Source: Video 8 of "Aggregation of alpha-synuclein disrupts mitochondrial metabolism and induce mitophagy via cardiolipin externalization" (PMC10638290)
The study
The authors use a light-induced protein aggregation (LIPA) tool to control clustering of alpha-synuclein, a protein linked to Parkinson's disease, and ask what its clustering, as distinct from its overexpression, does to mitochondria. The tool fuses alpha-synuclein to mCherry and to a plant photoreceptor (CRYolig2) designed to cluster under blue light.

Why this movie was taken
It is one of a live-imaging series comparing LIPA-α-syn with a control construct lacking alpha-synuclein (LIPA-Empty), unstimulated or after different lengths of blue light. Here, living HEK cells stably expressing LIPA-α-syn have had 6 h of blue light. Red is mCherry, reporting the LIPA-α-syn protein; green is mitoGFP, a co-expressed GFP targeted to mitochondria. Single two-colour panel; the printed clock runs from 0 to 237.5 s over 96 frames, about 2.5 s apart. Scale bar 10 µm. Any arrows are the authors' annotations.

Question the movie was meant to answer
How are the red LIPA-α-syn signal and the green mitochondria arranged relative to each other, and does this change over a few minutes?

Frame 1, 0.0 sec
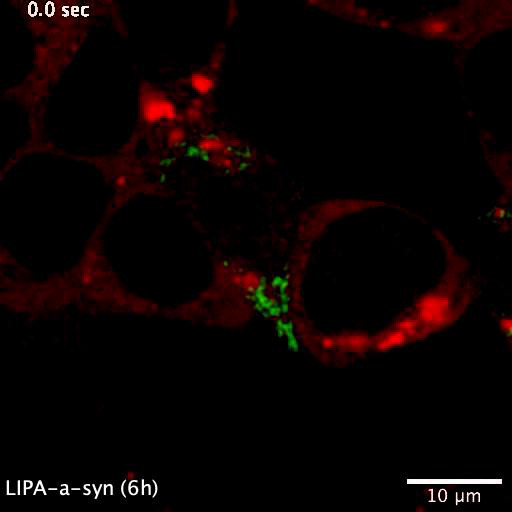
These HEK cells carry α-synuclein fused to mCherry and CRYolig2, a photoreceptor that self-associates under blue light. α-Synuclein is normally a soluble protein that binds membranes reversibly, and in Parkinson's disease it accumulates in inclusions that can contain mitochondria and other membranes. In fixed HEK cells, electron microscopy of LIPA-α-syn inclusions found mitochondria and endoplasmic reticulum ringing a core of vesicles and dysmorphic organelles [PMC8936469]. The experiment asks how living mitochondria meet such clusters, and whether the association persists or is only a chance encounter.

After 6 h of light, LIPA-α-syn occupies two pools. A dim pool fills the cytoplasm and leaves the nuclei as dark ovals, while dense inclusions, from under 1 µm to several µm across, sit mostly beside nuclei. One cell has packed them into a crescent along one side of its nucleus.

Only a few cells show mitoGFP, probably because expression is patchy, so unlabelled regions are not necessarily free of mitochondria. In one cluster, short mitochondrial pieces lie around and against LIPA-α-syn inclusions with little overlap. In another, a denser, branched mitochondrial group abuts a smaller inclusion. The two clusters probably sit on opposite sides of one cell, whose diffuse pool is much fainter than its neighbours'. At the edge of view, mitoGFP already overlaps a small punctum and part of a larger inclusion. The fragments could reflect division, or tubules crossing a thin optical section. One frame shows proximity; tethering would require the two to stay or move together.

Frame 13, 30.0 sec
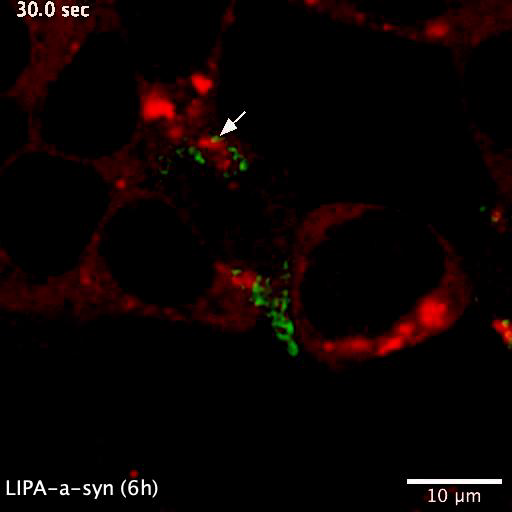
Mitochondria keep remodelling while the LIPA-α-syn inclusions beside them barely move, so the two behave differently over these 30 s. The large inclusions and the perinuclear crescent hold their places and general shape, as expected of big, crowded assemblies that diffuse little. The mitochondrial pieces around the upper inclusions shift and change outline within seconds, yet remain gathered at the inclusions' edges. At the authors' arrow, a small mitochondrial piece sits on an inclusion's rim from about 10 s to 30 s, partly overlapping it. This outlasts a passing encounter of a few seconds and fits attachment, but since the inclusion hardly moves, confinement in crowded cytoplasm could look the same.

In the lower group, the mitochondrial mesh rearranges but stays against its inclusion, and small pieces now also lie on the inclusion's nuclear side. Motor-driven movement along microtubules probably contributes; tubules entering or leaving the optical section could mimic fission or fusion, so I would claim neither.

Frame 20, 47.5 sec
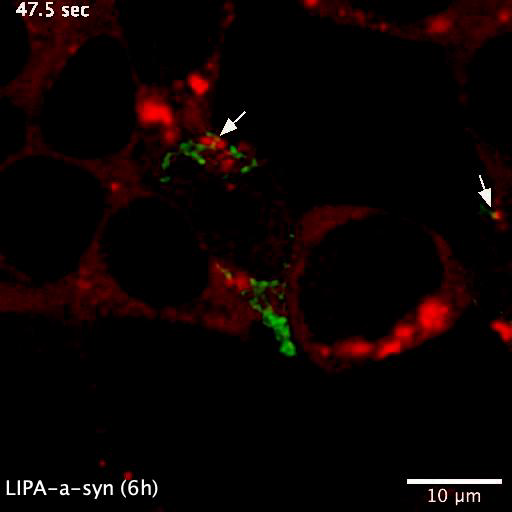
The mitochondria stay gathered around the LIPA-α-syn inclusions in the upper group for another 17 s while their own layout keeps changing. Scattered pieces at 30 s give way, from about 40 s, to longer stretches that by 47.5 s run from the inclusion's flank and arch away from it. Rejoining this quick makes me doubt that the pieces were all separate organelles; many were probably parts of tubules dipping out of the optical section, though fusion is possible. The inclusion at the first arrow also changes from a bar to several lumps, so slight focus change may contribute.

The contact at that arrow shifts inward: from about 40 s small mitoGFP spots lie over the inclusion's body rather than only its rim, although they still cover only about a tenth of it or less. A thin mitochondrial strand lies along the nuclear side of the lower inclusion. The second arrow marks a small α-synuclein punctum that still overlaps a mitochondrial piece, as at 30 s. By contrast, at the large inclusion at the edge of view, mitoGFP overlap peaks near 35 s and is gone by 45 s, so the mitochondrion has let go or left the section or field. Contact is therefore not held equally everywhere, and overlap at this resolution cannot distinguish surface binding from engulfment.

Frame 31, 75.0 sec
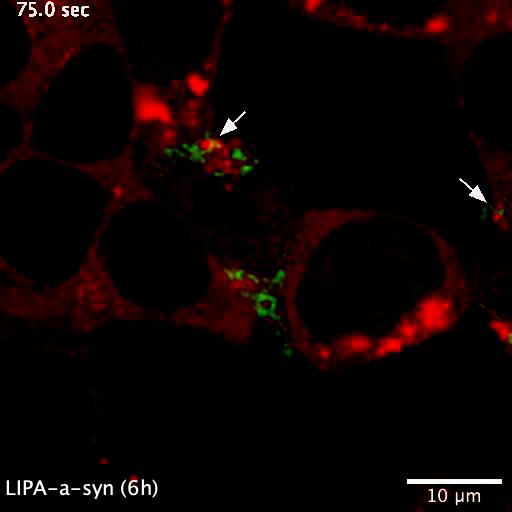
The mitochondria spread further over the inclusion at the first arrow while the lower group reorganises beside its own inclusion. At the first arrow, mitoGFP covers roughly a tenth of the inclusion near 50 s and nearly a quarter from about 60 to 75 s, while the mitochondria extending away from the cluster rearrange and shorten. A contact that grows and outlasts the motion around it favours attachment over chance, though a mitochondrion sliding above or below the inclusion would look the same. At the second site the overlap lasts until about 70 s, then loosens to mitochondrial pieces beside the punctum, so this contact may be reversible.

In the lower group, the thick arm extending away from the inclusion thins steadily from about 57 s and is nearly gone by 75 s, leaving a mesh with a ring about 2 µm across. Mitochondria can form rings under stress, but a loop of crossing tubules would look the same. Neighbouring nuclear outlines shift slightly, so the arm may have left the optical section rather than retracted or divided. MitoGFP still runs along the nuclear side of that inclusion. The perinuclear crescent remains essentially fixed.

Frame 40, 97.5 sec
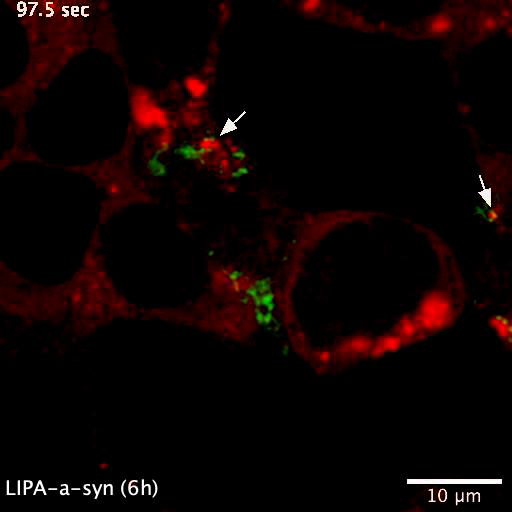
The mitochondria keep trading contacts with the LIPA-α-syn inclusions, loosening some and renewing others without leaving the area. At the first arrow, the overlap lasts until about 85 s, then shrinks by 95–97.5 s to a thin strip on the inclusion's rim, with most mitoGFP now alongside. Meanwhile, from 80 s, a mitochondrial segment on the side toward the largest inclusion bends away and becomes a hook, whose tip reaches that inclusion's tail by 97.5 s. At the second site, mitoGFP again overlaps the α-synuclein punctum, supporting a contact that loosens and re-forms, although small focus shifts could also do this.

Beside the lower inclusion, the ring opens within 5 s into branches, which draw into a compact mesh with small gaps by 95 s. That speed favours looping or crossing tubules over a stable, stress-type ring. Its strand along the inclusion has shortened but still touches it. Repeated, adjustable contact fits weak or multivalent membrane binding, though crowding could also keep them together.

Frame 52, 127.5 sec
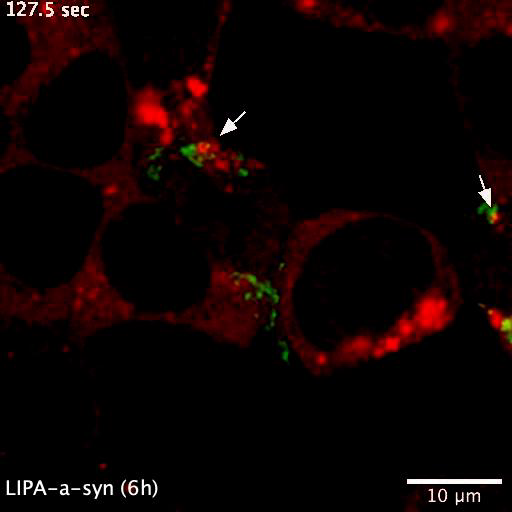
The mitochondrion at the first arrow stays with its LIPA-α-syn inclusion and regains closer contact while its neighbours come and go. It keeps touching the inclusion's flank as its shape changes. From about 122 s mitoGFP spreads under the inclusion, and by 127.5 s it overlaps the rim facing the mitochondrion, so the loosening near 97 s was temporary. By contrast, the hook loosens from the largest inclusion's tail from about 102 s, its tip comes back close to the tail near 112 s, and by 127.5 s it has thinned to faint fragments; a curved piece on the cluster's far side shrinks to a dot. Either may have dipped out of the optical section.

At the second site overlap persists as more mitochondrion gathers beside the punctum, and mitoGFP overlap increases about fourfold on the inclusion at the edge of view. The lower mesh loosens into strands that still touch the α-synuclein there. That inclusion remains as small lumps of similar brightness, but it stands out less because the diffuse pool beside it has become brighter, probably as focus or the neighbouring cytoplasm shifts. Persistence at several sites favours attachment through adjustable contacts, though confinement remains possible.

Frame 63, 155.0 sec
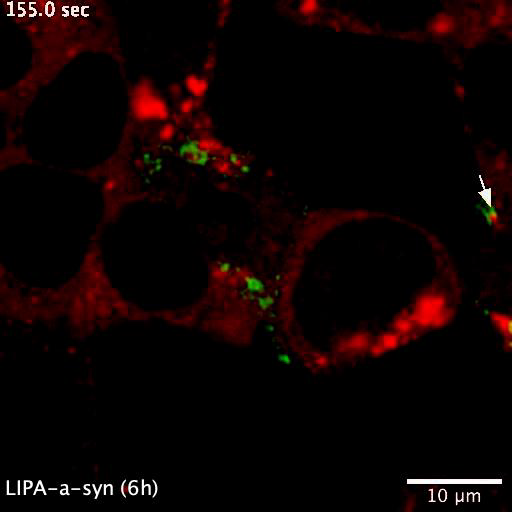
The mitochondrion at the first site loses nearly all its overlap with LIPA-α-syn by about 135 s but keeps its contact, so it seems held at the inclusion's surface rather than enclosed. It stretches into an arm that breaks into dots by 145 s, when a little mitoGFP again overlaps the inclusion's underside, then gathers into a compact body with a dim gap by 155 s, still abutting it. The authors' arrow disappears after 137.5 s, but the contact does not.

The α-synuclein itself is not wholly static. A small punctum stretched out from the row's far end at about 127 s lies by 135–140 s some 1.7 µm away, where it stays to 155 s. A step that long within about 5–10 s, followed by a halt, suits motor-driven transport, though a second punctum entering the section would look similar. The largest inclusion's tail, joined by bridges of varying strength until now, becomes nearly separate, through splitting or a focus change. At the second site overlap persists as the mitochondrion thins, while at the edge of view it falls by about two-thirds.

In the lower group, a nearly continuous strand at 140 s becomes separate clumps and dots by 155 s. This could be fragmentation, but similar gaps have closed within seconds before, so tubules leaving the optical section remain likely.

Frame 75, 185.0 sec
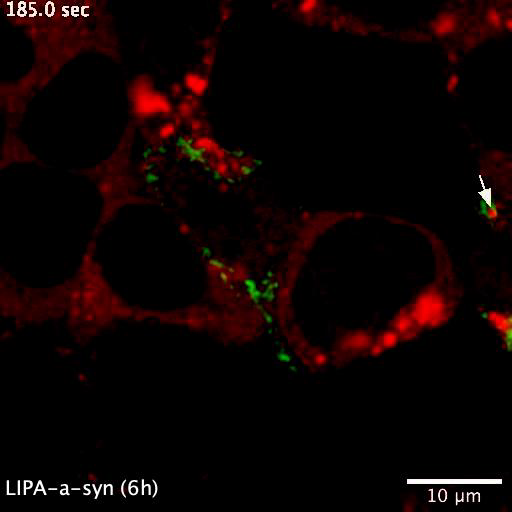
The mitochondria keep reshaping along the LIPA-α-syn inclusions without leaving them, now with contacts along much of the inclusion row. The compact body at the first site spreads from about 165 s into a branched piece that still follows the inclusion's flank. At the row's far end, where an authors' arrow is present from 162.5 to 175 s, a small mitochondrial piece overlaps an inclusion at 170 s, then sits mainly on its rim by 175 s; by 185 s pieces flank that end on both sides. This looks like surface contact shifting rather than steady engulfment.

At the second site the mitochondrion still hugs the punctum, and mitoGFP overlap peaks again, near 175 s, at the inclusion at the edge of view.

In the lower group, the clumps rejoin into a mesh by 170 s, which weakens fragmentation as the explanation. A thin mitochondrial strand crosses the adjacent α-synuclein lumps at 175 s and breaks into overlapping pieces by 185 s. Beyond that strand's tip a small α-synuclein punctum appears from about 175 s and moves roughly 1 µm along the nuclear edge by 185 s, sharpening as it goes. Small α-synuclein bodies can therefore travel even while the large inclusions stay put.

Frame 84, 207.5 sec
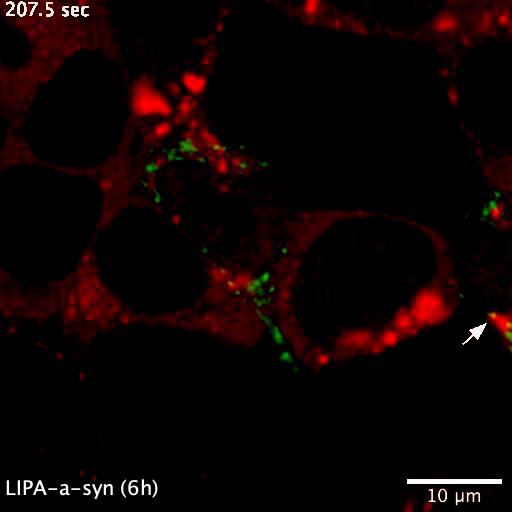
Mitochondrial contact with the LIPA-α-syn inclusions keeps being renewed, most clearly on the inclusion at the edge of view. At 185 s a small mitochondrial piece lies just off its tip; it reaches the tip by about 192.5 s, and at the authors' new arrow mitoGFP overlaps the tip at 205–207.5 s. The overlap is weak at 200 s, so this looks more like adjustable surface contact than steady engulfment. At the second site the mitochondrion gathers beside the punctum, lengthens by 200 s, then appears as several pieces that still surround it.

At the first site a thin mitochondrial strand runs along the inclusion's underside at 192.5 s, and by 200 s a small mitoGFP spot overlaps the notch between neighbouring inclusions. Other mitochondria there form a broken arc leading away from the row. Beside the lower mesh, mitoGFP still abuts distinct α-synuclein lumps, and the strand trailing from that mesh becomes more continuous by 200 s, then partly breaks again. The small punctum at the nuclear edge has moved up to about 1 µm farther by 187.5 s and then stops. The perinuclear crescent stays fixed, so at the large inclusions contacts change mainly because mitochondria move.

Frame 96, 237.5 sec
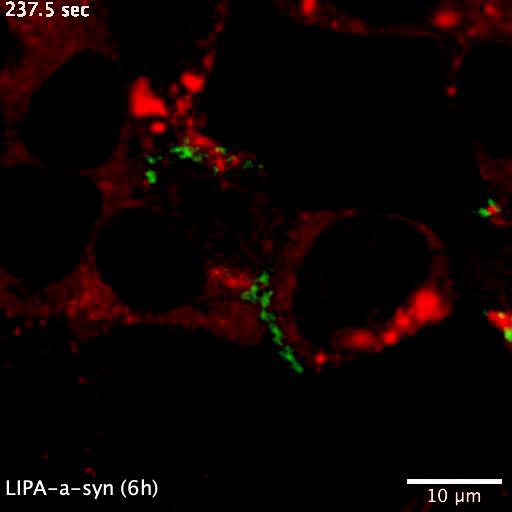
The mitochondria end the movie still gathered at LIPA-α-syn inclusions, with contacts that last while their exact positions shift. On the inclusion at the edge of view, mitoGFP at the tip is lost around 217.5 s, but by 232.5–237.5 s a small piece is back there, another spot overlaps the body, and a larger piece lies along the flank. At the second site the mitochondrion stays wrapped partly around its punctum. In the upper group the arc's trailing end disappears and a separate clump remains, while the main body and smaller pieces still touch the inclusion row.

The strand trailing from the lower mesh becomes almost continuous by 227.5 s, again arguing against lasting fragmentation, though fusion is unproven. The mesh now meets mainly the end of the α-synuclein patch. The small punctum at the nuclear edge is no longer seen after about 215 s.

Over four minutes, mitochondria in the upper cluster lie within 0.5 µm of inclusions somewhat more often than if their pattern is displaced by 1.5–3 µm (about 42% against 28% of mitoGFP), yet overlap them no more (about 11% either way). Remodelling mitochondria beside nearly fixed inclusions therefore fit reversible surface contact better than engulfment. Membrane binding could cause it, and elsewhere aggregated α-synuclein binds purified mitochondria more strongly than monomer does [PMC6419482]. Confinement remains possible, because displaced patterns can fall where mitochondria could not go, and this movie cannot show whether mitochondrial function is impaired.

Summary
LIPA-α-syn couples α-synuclein to a photoreceptor that self-associates in blue light. After 6 h of light, these cells hold dense inclusions alongside a dim cytoplasmic pool that is largely absent from nuclei; the companion movie of unstimulated LIPA-α-syn cells shows instead a diffuse pool that also fills the nucleus. The large inclusions and the perinuclear crescent barely move over 237.5 s, as expected of crowded assemblies, while small puncta can step 1–2 µm within about 15 s and the mitochondria remodel within seconds, probably through motors and membrane dynamics.

In the upper group, mitochondria cover about a tenth of one inclusion at 47.5 s and over a quarter near 80 s, loosen by 97.5 s, regain overlap at 127.5 s, and lie mainly along its flank by 155 s. At the second site, mitochondria lie at a small punctum from the first frame, with overlap that is lost from about 20 to 27 s and again weakens near 75 s. On the inclusion at the edge of view, overlap is present early, vanishes by 45 s, is strongest near 130 and 175 s, and still returns at the end. The lower mesh loses its thick arm by 75 s, but a nearly continuous strand is present at 237.5 s. This argues against lasting fragmentation, although tubules crossing the optical section could also explain the change.

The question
The movie answers partly. LIPA-α-syn inclusions and mitochondria lie mostly side by side, with small, changing overlaps, and many inclusions, including the crescent, have no labelled mitochondria beside them. The frames at 47.5, 127.5, 185 and 237.5 s show associations at the upper and second sites while exact contacts shift; at the edge of view contact is absent at 47.5 s and present at the other three. In the upper cluster, overlap averages about 11% of mitoGFP, peaks near 60–88 s and shows no steady increase. It is no greater than when the mitochondrial pattern is displaced by 1.5–3 µm, whereas closeness within 0.5 µm is somewhat greater (about 42% against 28%). This fits reversible surface contact, as does electron microscopy of fixed cells showing LIPA-α-syn inclusions ringed by mitochondria and endoplasmic reticulum [PMC8936469], but confinement in crowded cytoplasm, and overlap through the depth of the section, remain possible. The companion LIPA-Empty movie at 6 h has no comparable large inclusions, so it cannot test whether an inclusion without α-synuclein would gather mitochondria; at 24 h a LIPA-Empty aggregate also sits among mitochondria, and the authors mark a contact there. These movies alone therefore do not show that α-synuclein causes the association. Short or rounded mitochondria are not diagnostic either, since the 6 h LIPA-Empty cells have them too.

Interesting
1. The largest inclusion's tail is nearly separate in the first 20 s, bridged to varying degrees from about 30 to 127 s, and clearly separate from about 157 s to the end. Inclusions may be deformable or loosely joined lumps that can rejoin. Confidence is low, because focus could do this; fast z-stacks and photobleaching recovery would test it.

2. One cell keeps its inclusions in a crescent hugging the nucleus. It could be an aggresome-like deposit gathered along microtubules. The persistence is clear, but the mechanism is a guess. Staining for vimentin and γ-tubulin, and nocodazole during the light period, would test it.

3. A punctum at a cell margin in the upper corner of the field appears briefly near 90 and 110 s, disappears, and is then present from about 150 s to the end. Coming and going suggests movement through the optical section more than new clustering. Continued clustering is still possible: small puncta become more numerous during this movie and the 3 h one, and brief 488 nm pulses, a wavelength commonly used to excite GFP, drive LIPA clustering [PMC8936469]. Against imaging light as the cause, the unstimulated LIPA-α-syn movie shows no such rise, and focus drift also brightens the diffuse pool here. Imaging with a far-red mitochondrial marker and no blue excitation, compared with the present settings in z-stacks, would separate these.

